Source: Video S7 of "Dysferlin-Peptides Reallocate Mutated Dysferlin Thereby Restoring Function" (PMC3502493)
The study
Dysferlin is a membrane protein involved in calcium-dependent repair of the muscle cell membrane; mutations in it cause the muscular dystrophy LGMD2B. The authors add short dysferlin-derived peptides, coupled to the cell-penetrating peptide TAT, to cells carrying missense mutations and test dysferlin location, membrane repair and ER stress.

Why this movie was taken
It is one of three films of mechanical wounding with an atomic force microscope (the others: a normal myotube and an untreated mutant myotube). This is a primary human myotube from a patient homozygous for DYSF p.L1341P, treated with peptide B2 (10-mer containing the mutated amino acid). The cantilever is used to make a 2 µm longitudinal cut at 40 nN, at 37°C. Transmitted-light view through a 40x objective; no fluorescent marker. The large tool is the cantilever. The green box marks a region that appears enlarged in the top-right inset. Printed clock: 0 to 49 s; no scale bar visible.

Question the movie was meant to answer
What happens to the membrane lesion over time after wounding in a peptide-treated mutant myotube?

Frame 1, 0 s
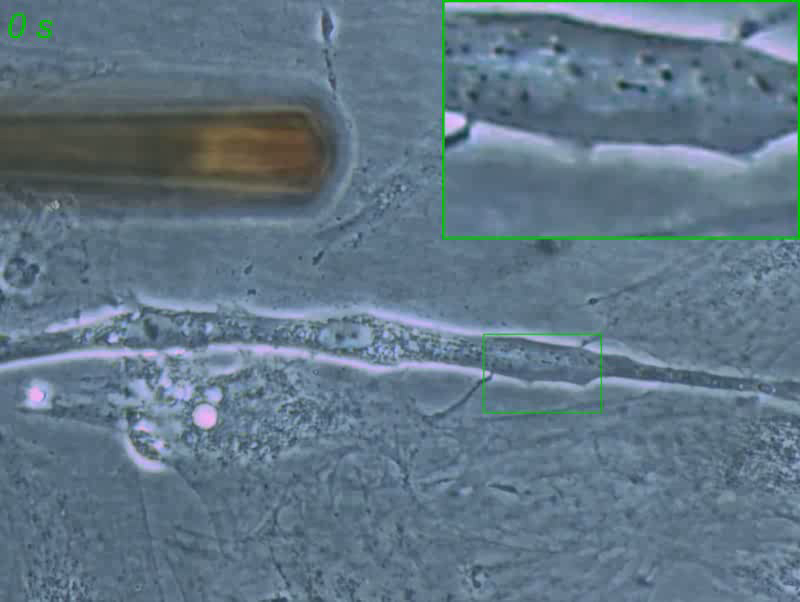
The myotube is a long syncytium formed by fusion of myoblasts, and its plasma membrane, the sarcolemma, is all that keeps millimolar external calcium out of a cytosol held near 100 nM. When that membrane tears, calcium rushes in. In healthy muscle this triggers repair within seconds to tens of seconds: dysferlin, a C2-domain protein of the sarcolemma and vesicles, helps bring membrane to the breach and fuse it there, alongside annexins and MG53. This patient's L1341P dysferlin is probably misfolded, held in the ER and degraded, leaving too little at the surface. The cut therefore asks whether peptide B2 lets enough mutant protein reach the membrane to reseal it.

The myotube appears intact and unwounded. The cantilever stands clear of it, and the phase-contrast halo runs unbroken along both flanks, with no gap or spilled cytoplasm. Its thicker part is packed with granules and vesicles around a pale oval that is probably a nucleus. The boxed segment is thinner and smoother, with scattered dark granules, probably mitochondria or other organelles, and its lower edge is gently scalloped, perhaps between adhesion points. Flat, spread cells, probably unfused myoblasts or fibroblasts, surround it. Dysferlin itself is unlabelled, so only the lesion's fate can report repair.

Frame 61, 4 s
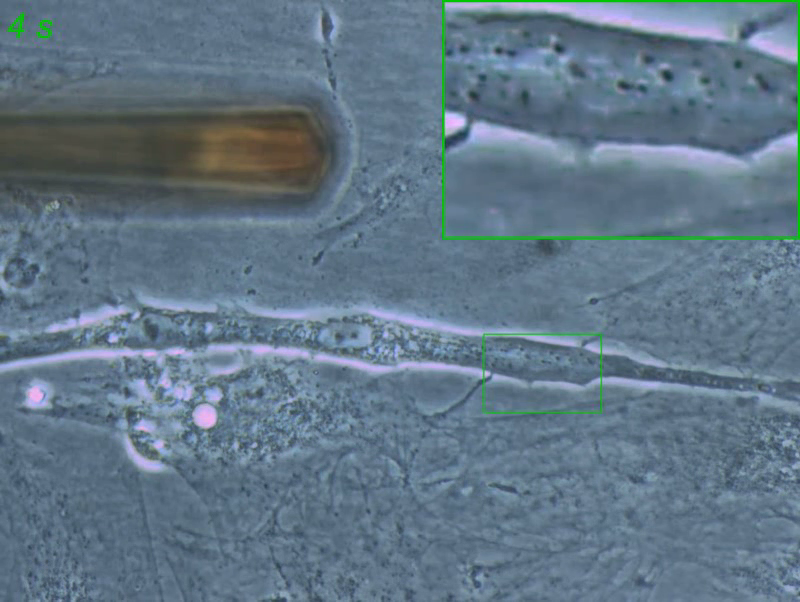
The myotube is still unwounded and holds steady, so these four seconds serve as a baseline. The cantilever has not moved onto it, both flanks keep their unbroken outline, and the scalloped lower edge of the boxed segment stays where it was. With the sarcolemma sealed, there should be no calcium surge to contract the cell or drive vesicles to the surface, and the myotube shows neither shortening nor blebbing.

The dark granules in the boxed segment keep nearly the same arrangement. Any shifts are too small to separate from image compression, so the cytoplasm shows no directed flow; the cytoskeleton probably restrains these organelles. The pale oval in the thicker part now shows dark spots inside, probably nucleoli, which strengthens its reading as a nucleus. This quiet baseline says nothing yet about repair or peptide B2, but it means that a sudden change at the cut could be attributed to wounding.

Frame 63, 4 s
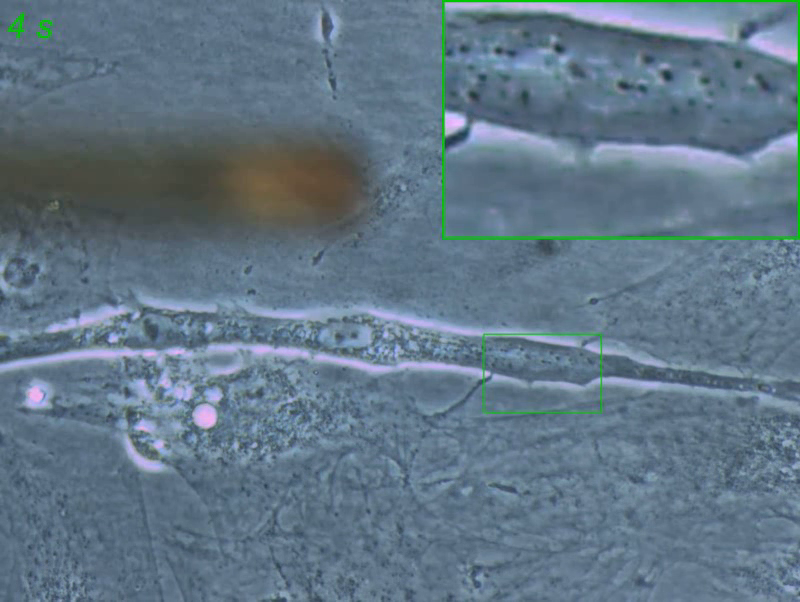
The myotube remains sealed and unwounded while the cantilever starts its approach: the probe has blurred and moved both along the axis of the cell and toward it, so it has most likely been lifted out of the focal plane before being brought over the myotube. Nothing has yet loaded the sarcolemma. Both flanks keep their continuous outline, and the scalloped edge and dark granules of the boxed segment are unchanged. The probe's movement through the medium does not visibly disturb the cell, which suggests that the myotube is firmly anchored to its substrate.

Besides the pale oval described earlier, the thicker part holds a second pale area with one large dark body, possibly another nucleus with a prominent nucleolus, as expected in a multinucleated syncytium. Membrane repair has not been tested yet, so this interval only extends the baseline.

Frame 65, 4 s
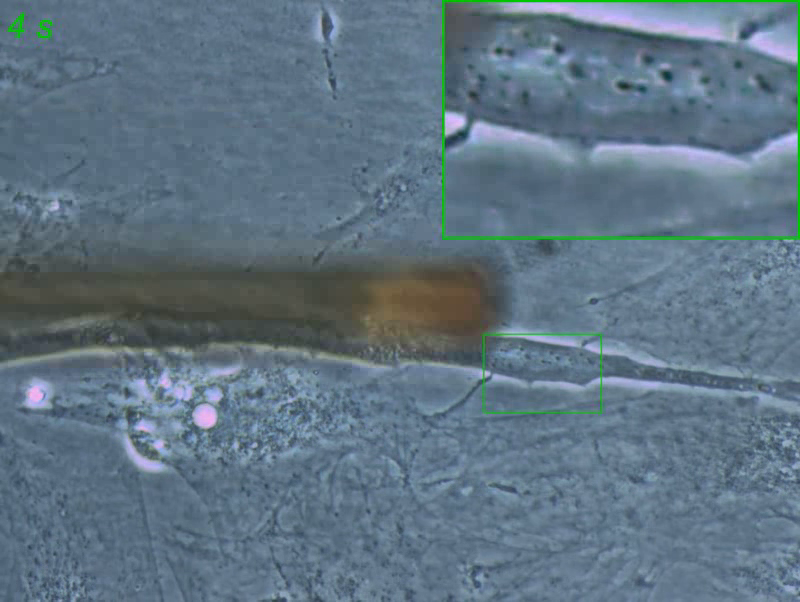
The myotube still shows no sign of a wound, although the cantilever now lies over its thicker, granule-rich part with its free end beside the boxed segment. The probe remains blurred, so most of it is still above the cell and this is probably the final approach. The visible lower flank keeps its unbroken course beneath the probe, and the boxed segment keeps its width, scalloped edge and granule pattern. The myotube has not shortened, buckled or blebbed, which argues against a large calcium entry or a gross tear so far, but the shaded upper flank cannot be judged.

The sarcolemma resists light contact because an actin- and dystrophin-based cortex supports it from within. A sharp tip at 40 nN probably breaches it by concentrating force on a very small area. The thinner, less granular segment next to the probe should make a lesion, and any resealing, easier to see.

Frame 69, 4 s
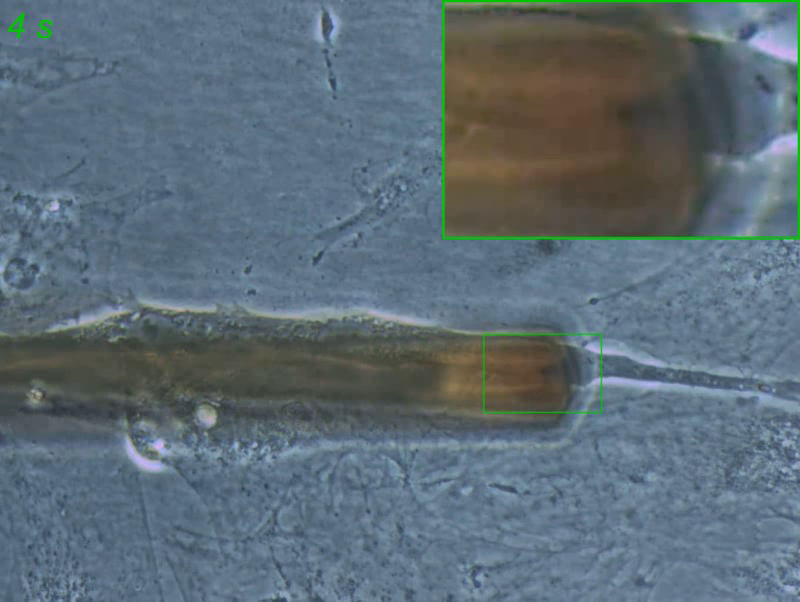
The boxed segment is now the likely target: the cantilever's free end covers it and looks sharper, so the probe is probably close to the sarcolemma or already touching it. Known membrane mechanics suggest what happens under the tip. A lipid bilayer stretches only a few percent before it tears, and muscle cells buffer this with spare membrane in folds and caveolae, so a tip must exhaust that reserve locally or pierce through it. Whether the sarcolemma has been breached cannot be seen beneath the opaque probe, and the abrupt jump at an unchanged clock leaves contact untimed.

The rest of the myotube shows no response. Its upper flank, now exposed, is continuous, which settles the earlier doubt about it, and the thin process beyond the probe keeps its course and calibre, with no visible contraction or blebbing. The previous position was therefore not quite the final approach, since the probe still had to move onto this segment.

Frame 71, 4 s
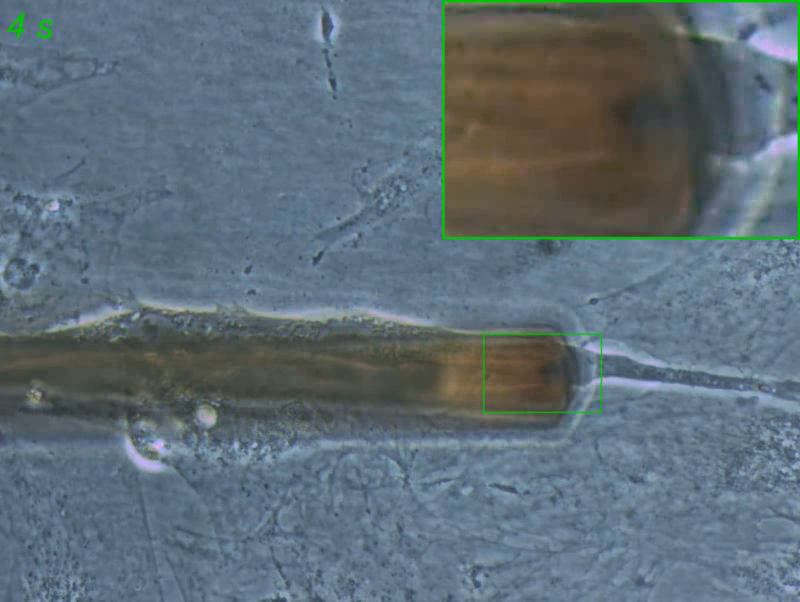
The sarcolemma of the boxed segment is probably taking load now. A dark patch near the cantilever's free end, probably the tip or its shadow, has become more distinct, and the probe's edges are crisper, as expected if it has come down closer to the cell. A myotube pressed this way should first dent, as its membrane and actin cortex spread the force. It should tear only where the tip concentrates the force beyond what the cortex can bear, so contact need not yet mean a wound.

Beyond the probe, the myotube does not react: the thin process keeps its outline and calibre, and the exposed upper flank neither retracts nor blebs. This argues against a large contraction, but it cannot exclude a micrometre-scale cut with local calcium entry hidden under the probe. The start of wounding remains untimed, and nothing here bears on repair or peptide B2.

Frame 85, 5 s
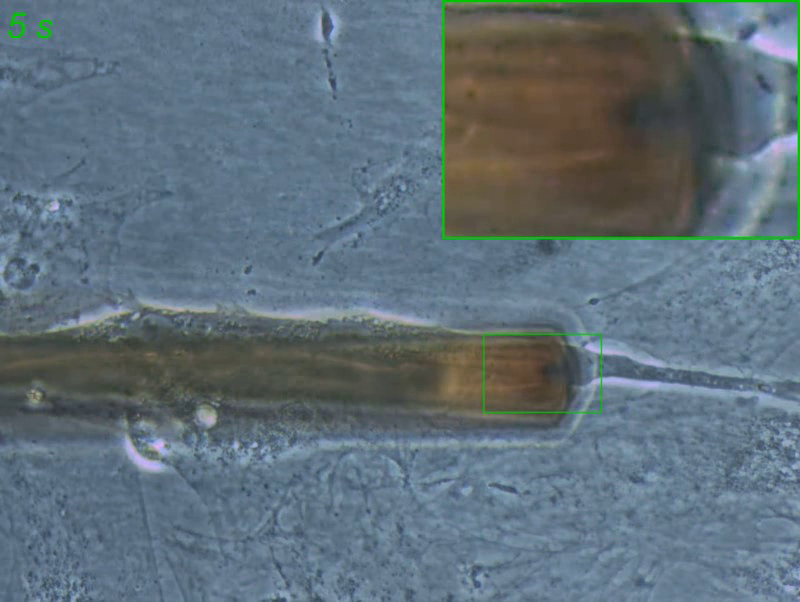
The myotube did not visibly change over this second. The cantilever's free end and the dark patch near it, probably the tip, stayed in place over the boxed segment almost throughout, so if the tip was already touching the sarcolemma, it was pressing in one place. Only at the end do both make a first small step along the cell axis, which may be the beginning of the longitudinal cut. The thin process just beyond the probe keeps its calibre, its outline and the small dark body near its edge, so the segment is not being noticeably pulled along its axis or shortened.

A breach under the tip would admit calcium at once, but a small influx can stay local because cytosolic buffers and pumps limit its spread. A still myotube is therefore compatible with either a dented, sealed membrane or a tiny hidden tear. The lesion, and any repair helped by peptide B2, can be judged only once the probe uncovers this segment.

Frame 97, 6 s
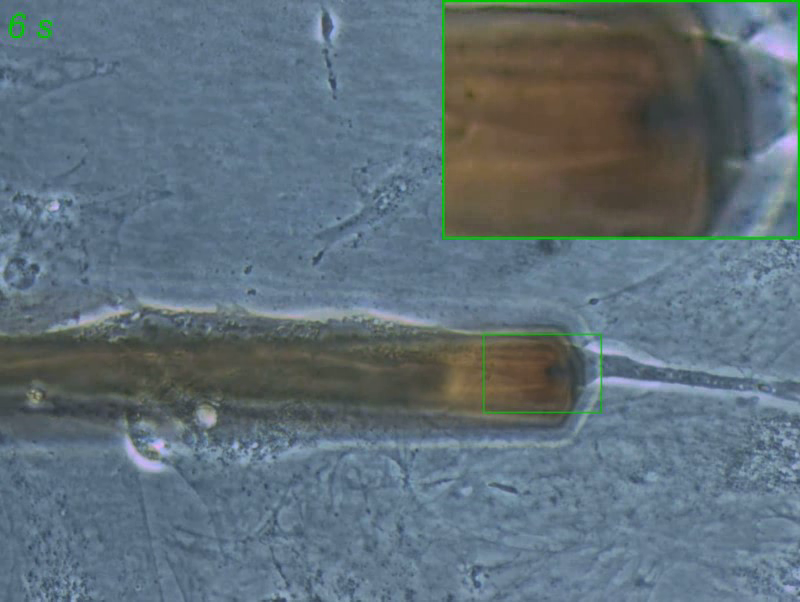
The longitudinal cut is probably being made. The cantilever's free end and the dark patch that probably marks the tip advance together along the axis of the boxed segment, in several small steps spread fairly evenly over the second. If the tip has already pierced the sarcolemma, this motion would extend a puncture into a slit, severing the bilayer and the actin- and dystrophin-based cortex beneath it. Alternatively, a tilted cantilever slides forward as it is pressed down, so the motion could reflect rising load on a membrane that is still sealed.

The thin process ahead stays in place and keeps its calibre, so the tip is not pushing the whole segment along; the cell's adhesions probably hold it. The exposed flanks show no retraction or blebbing, so any calcium entry has no visible effect beyond the probe. The lesion itself remains hidden, so neither its opening nor any repair aided by peptide B2 can be judged.

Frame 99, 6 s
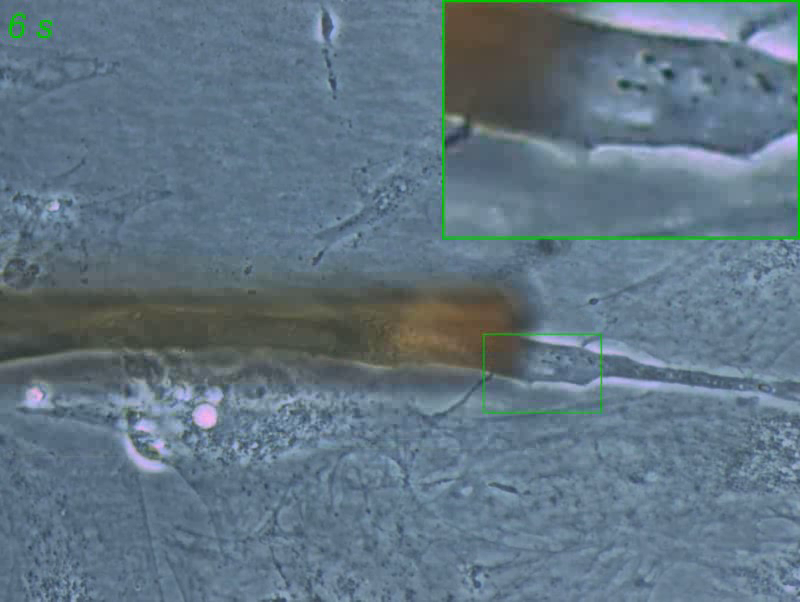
The boxed segment has probably been cut. The cantilever has lifted and moved aside, and the newly exposed cytoplasm contains a bright, pale patch elongated along the cell axis. It lies on the track the tip had just followed, is about twice as long as the tip's travel, and occupies a place where the cytoplasm was uniformly dark before contact. A pre-existing pale area is therefore ruled out, and the match favours the cutting interpretation of the tip's advance. The patch may be where the membrane and cortex parted and dense cytoplasm was displaced; a dent or a vacuole raised by the pressure remains possible, and the probe's shadow still covers part of the segment.

If the sarcolemma is open, calcium is now entering down its steep gradient, and resealing should begin as vesicles are recruited to fuse at the edges. The myotube otherwise holds together: dark granules remain beside the patch, the exposed flanks are continuous, and no cytoplasm visibly spills out. The damage is therefore local. This is the starting point for judging closure, and it shows nothing yet about peptide B2.

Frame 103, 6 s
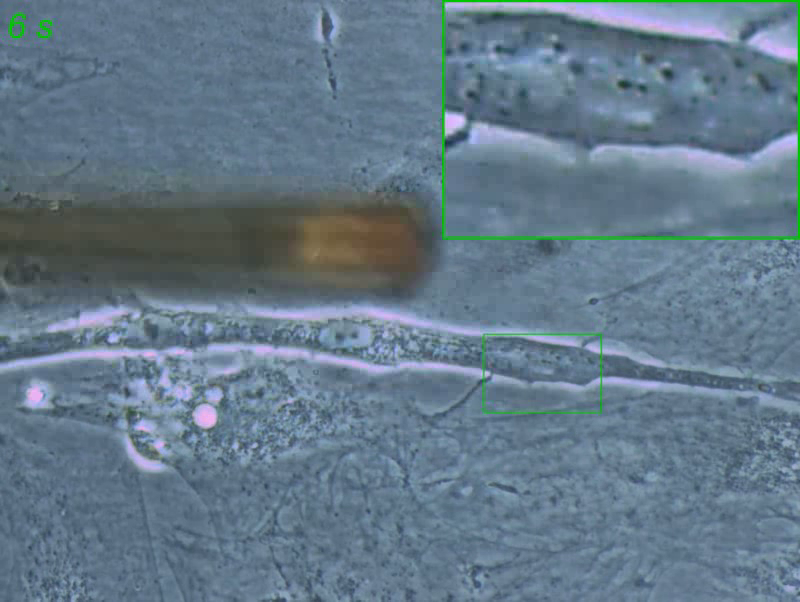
The wounded myotube is intact as a whole, so any breach in its sarcolemma is confined to the boxed segment. With the cantilever now clear, both flanks run unbroken, the scalloped edge is preserved, and the pale nucleus in the thicker part still shows its dark spots. There is no contraction, blebbing or visible loss of cytoplasm. Calcium entering through a micrometre-scale slit would be buffered and pumped near its source, so the rest of the syncytium could be spared.

The pale patch stays in place and dims only slightly, mostly at its two ends, while the probe's shadow lifts; this is no evidence of resealing yet. The other pale areas now uncovered were there before the cut, whereas this patch was not, so it remains the best candidate for the lesion. Compared with before contact, most of the dark granules beside it sit marginally farther from it, by less than a tenth of the tip's travel, and the segment is about one to two percent wider. The tip probably pushed cytoplasm aside or flattened the segment a little, which leaves a second, mechanical trace of the injury to follow.

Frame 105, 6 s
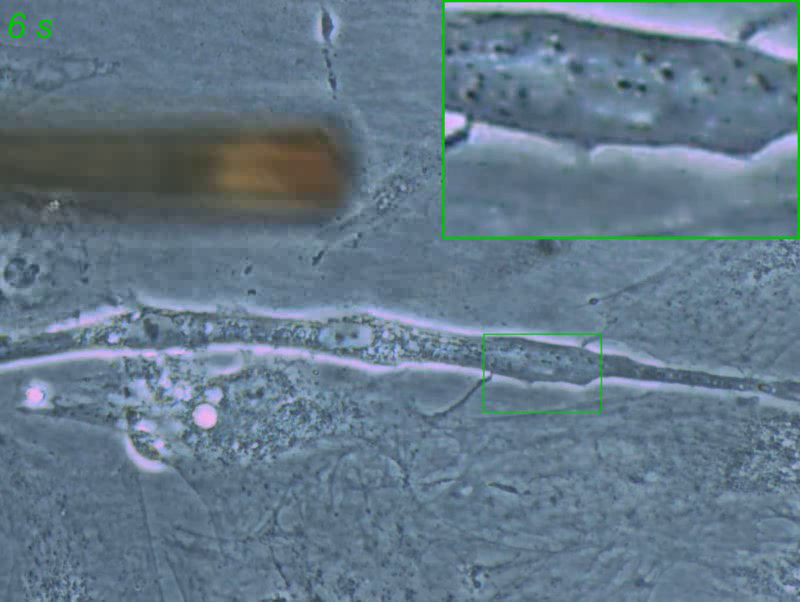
The wounded myotube does not change measurably as the cantilever withdraws farther. Both flanks stay continuous, the boxed segment keeps its calibre and scalloped edge, and there is no sign of contraction, blebbing or cytoplasm loss. The pale patch that may be the lesion persists near the lower flank, perhaps slightly fainter, but the difference is too small to count as closure. It has not lengthened or widened either, so if it is a slit, the remaining cortex is probably keeping membrane tension from pulling it open.

The dark granules beside the patch hold their positions, so no large organelles are being swept toward it or out of the cell. Repair could still be under way unseen: in other cells, annexins bind exposed phospholipids within seconds of calcium entry, and many of the vesicles involved are too small to resolve here. With the probe now well clear of the segment, later changes in the patch will be easier to attribute to the cell.

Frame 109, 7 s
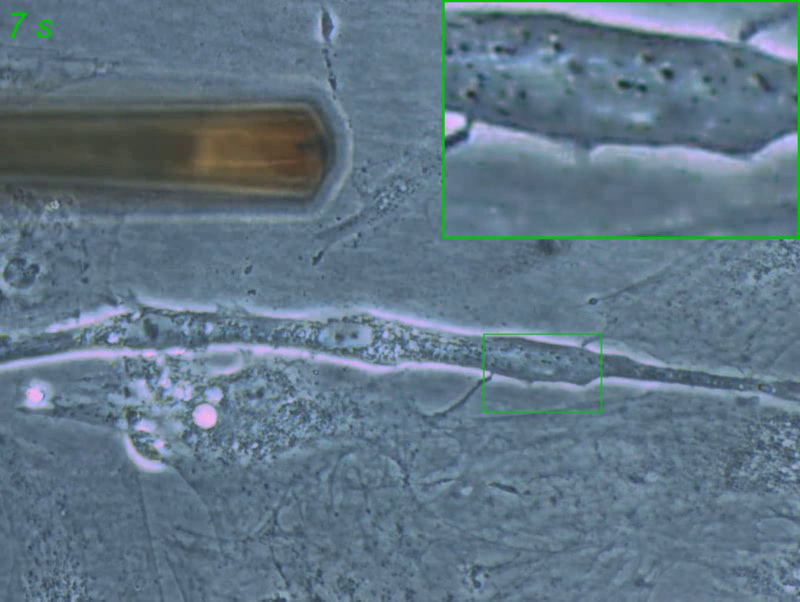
The myotube shows no measurable response in this interval, so its outward state is the same as just after the probe withdrew. The pale patch near the lower flank of the boxed segment keeps its brightness relative to its surroundings, the dark granules around it stay in place, and both flanks remain continuous. If the patch is the slit, it is neither spreading nor visibly closing. The cortex, still anchored on either side, probably holds its edges while calcium-driven vesicle fusion, if under way, remains below what this optical view can resolve.

About a second after the probable cut, a lack of visible closure is not a repair failure: healthy human myotubes took about 80 s to stop taking up dye after a micrometre-sized laser wound (PMC7409186). The cantilever comes back into sharp focus well away from the wounded segment without disturbing it, so it no longer loads or shades the candidate lesion. Whether peptide B2 helps remains open.

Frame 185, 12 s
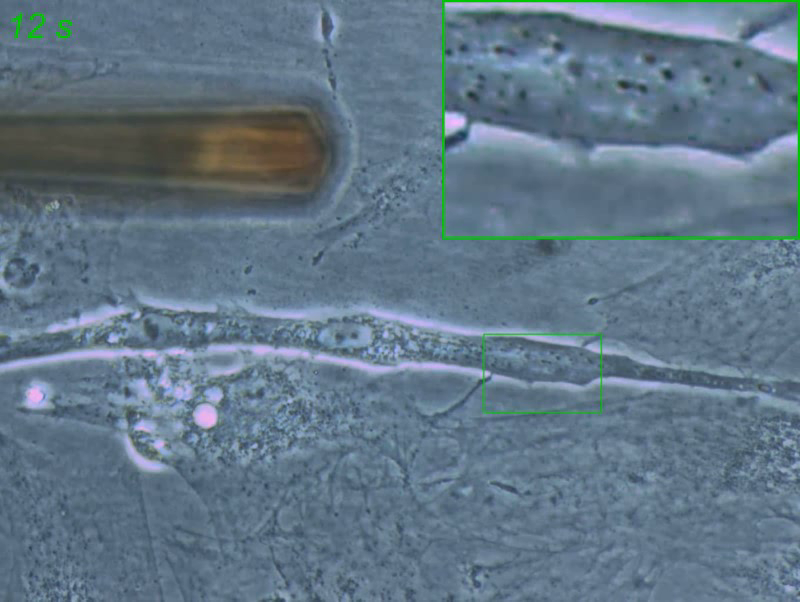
The wounded myotube is probably resealing. The elongated pale patch near the lower flank of the boxed segment shrinks steadily from about 8 s, losing first its ends and then some of its brightness, and by 12 s it keeps somewhat less than two thirds of the contrast it had when uncovered. The closure is therefore under way but not half complete. The probe is now far from this segment and the other pale areas keep their brightness, so neither its shadow nor a focus change explains the loss. This strengthens the reading of the patch as the cut or a dent made with it, rather than a stable vacuole.

Beneath the fading patch, entering calcium probably drives vesicles to fuse with each other and with the torn sarcolemma, while cytoplasm and cortex fill back in. The dark granules hold the slightly displaced places they took at the cut, and the flanks neither contract nor bleb, so closure appears local, without gross remodelling. The course fits repair aided by peptide B2, but only comparison with the untreated mutant myotube can credit the peptide, and optical fading does not prove a sealed bilayer.

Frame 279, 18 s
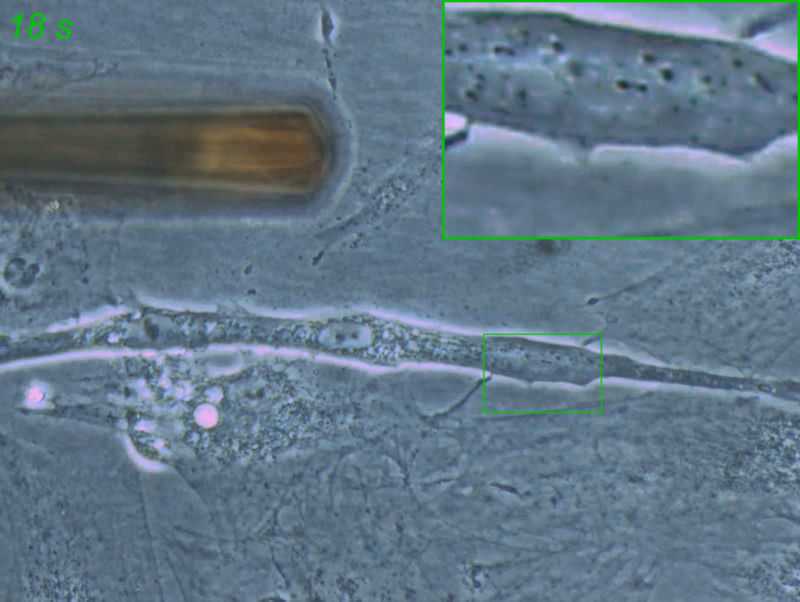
The myotube closes most of the visible lesion in this interval. The pale patch near the lower flank of the boxed segment breaks into small spots that blend into the surrounding cytoplasm: it passes half its early contrast at about 14 s, and by 18 s, about twelve seconds after the probable cut, only about a third is left, little of it obvious to the eye. The fall is smooth and gradual, without a sudden snap, as expected if cytoplasm and cortex fill back in beneath a membrane patch that may have formed earlier. Other pale areas in the segment keep their brightness, so focus drift cannot account for it.

The larger dark granules keep their places, and the flanks neither retract nor bleb. An unsealed tear would let calcium keep entering, which in muscle tends to cause hypercontraction and swelling, so this calm modestly favours a sealed or very small breach. A tracer dye would be needed to prove a seal, and the untreated mutant myotube to credit peptide B2.

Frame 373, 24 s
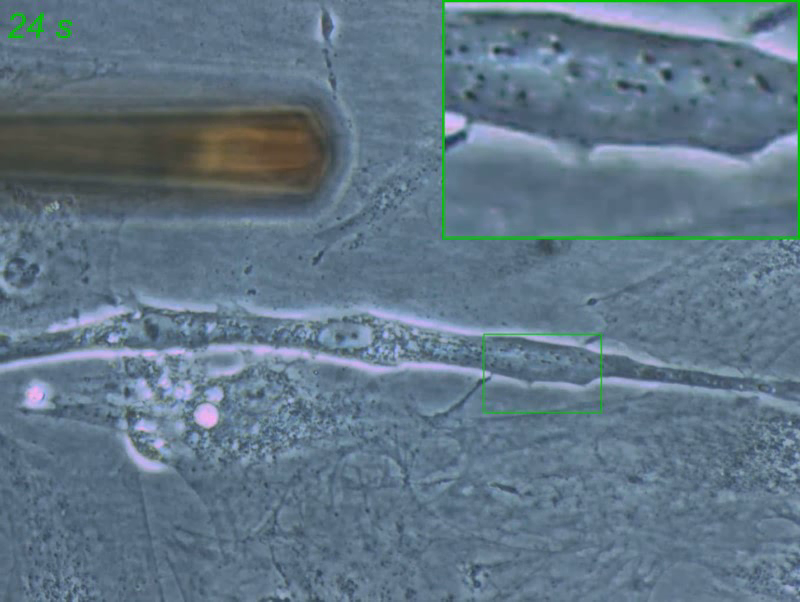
The myotube keeps its lesion closed to the eye, while the fading continues more slowly: the remaining contrast near the lower flank of the boxed segment falls from about a third to about a quarter of its early value and does not rebound. The dark granules keep their arrangement, the scalloped edge its contour, and the thin continuation of the myotube its calibre. This is a slow tail of the same recovery, as expected if a torn actin cortex is rebuilt over tens of seconds beneath a new membrane patch, while pumps and exchangers clear the calcium that entered. Neither can be seen here.

The main change lies outside the wound. A fine process that had met the upper flank of this segment draws back from it between about 19 and 22 s, leaving a clear gap. It could be a filopodium or a neighbour's process whose adhesion gave way. It lets go well over ten seconds after the probe left, so direct dislodging by the probe is unlikely; ordinary protrusion turnover or a delayed reaction to the wound are both possible. The lasting closure does not show that the bilayer is sealed or that peptide B2 is responsible.

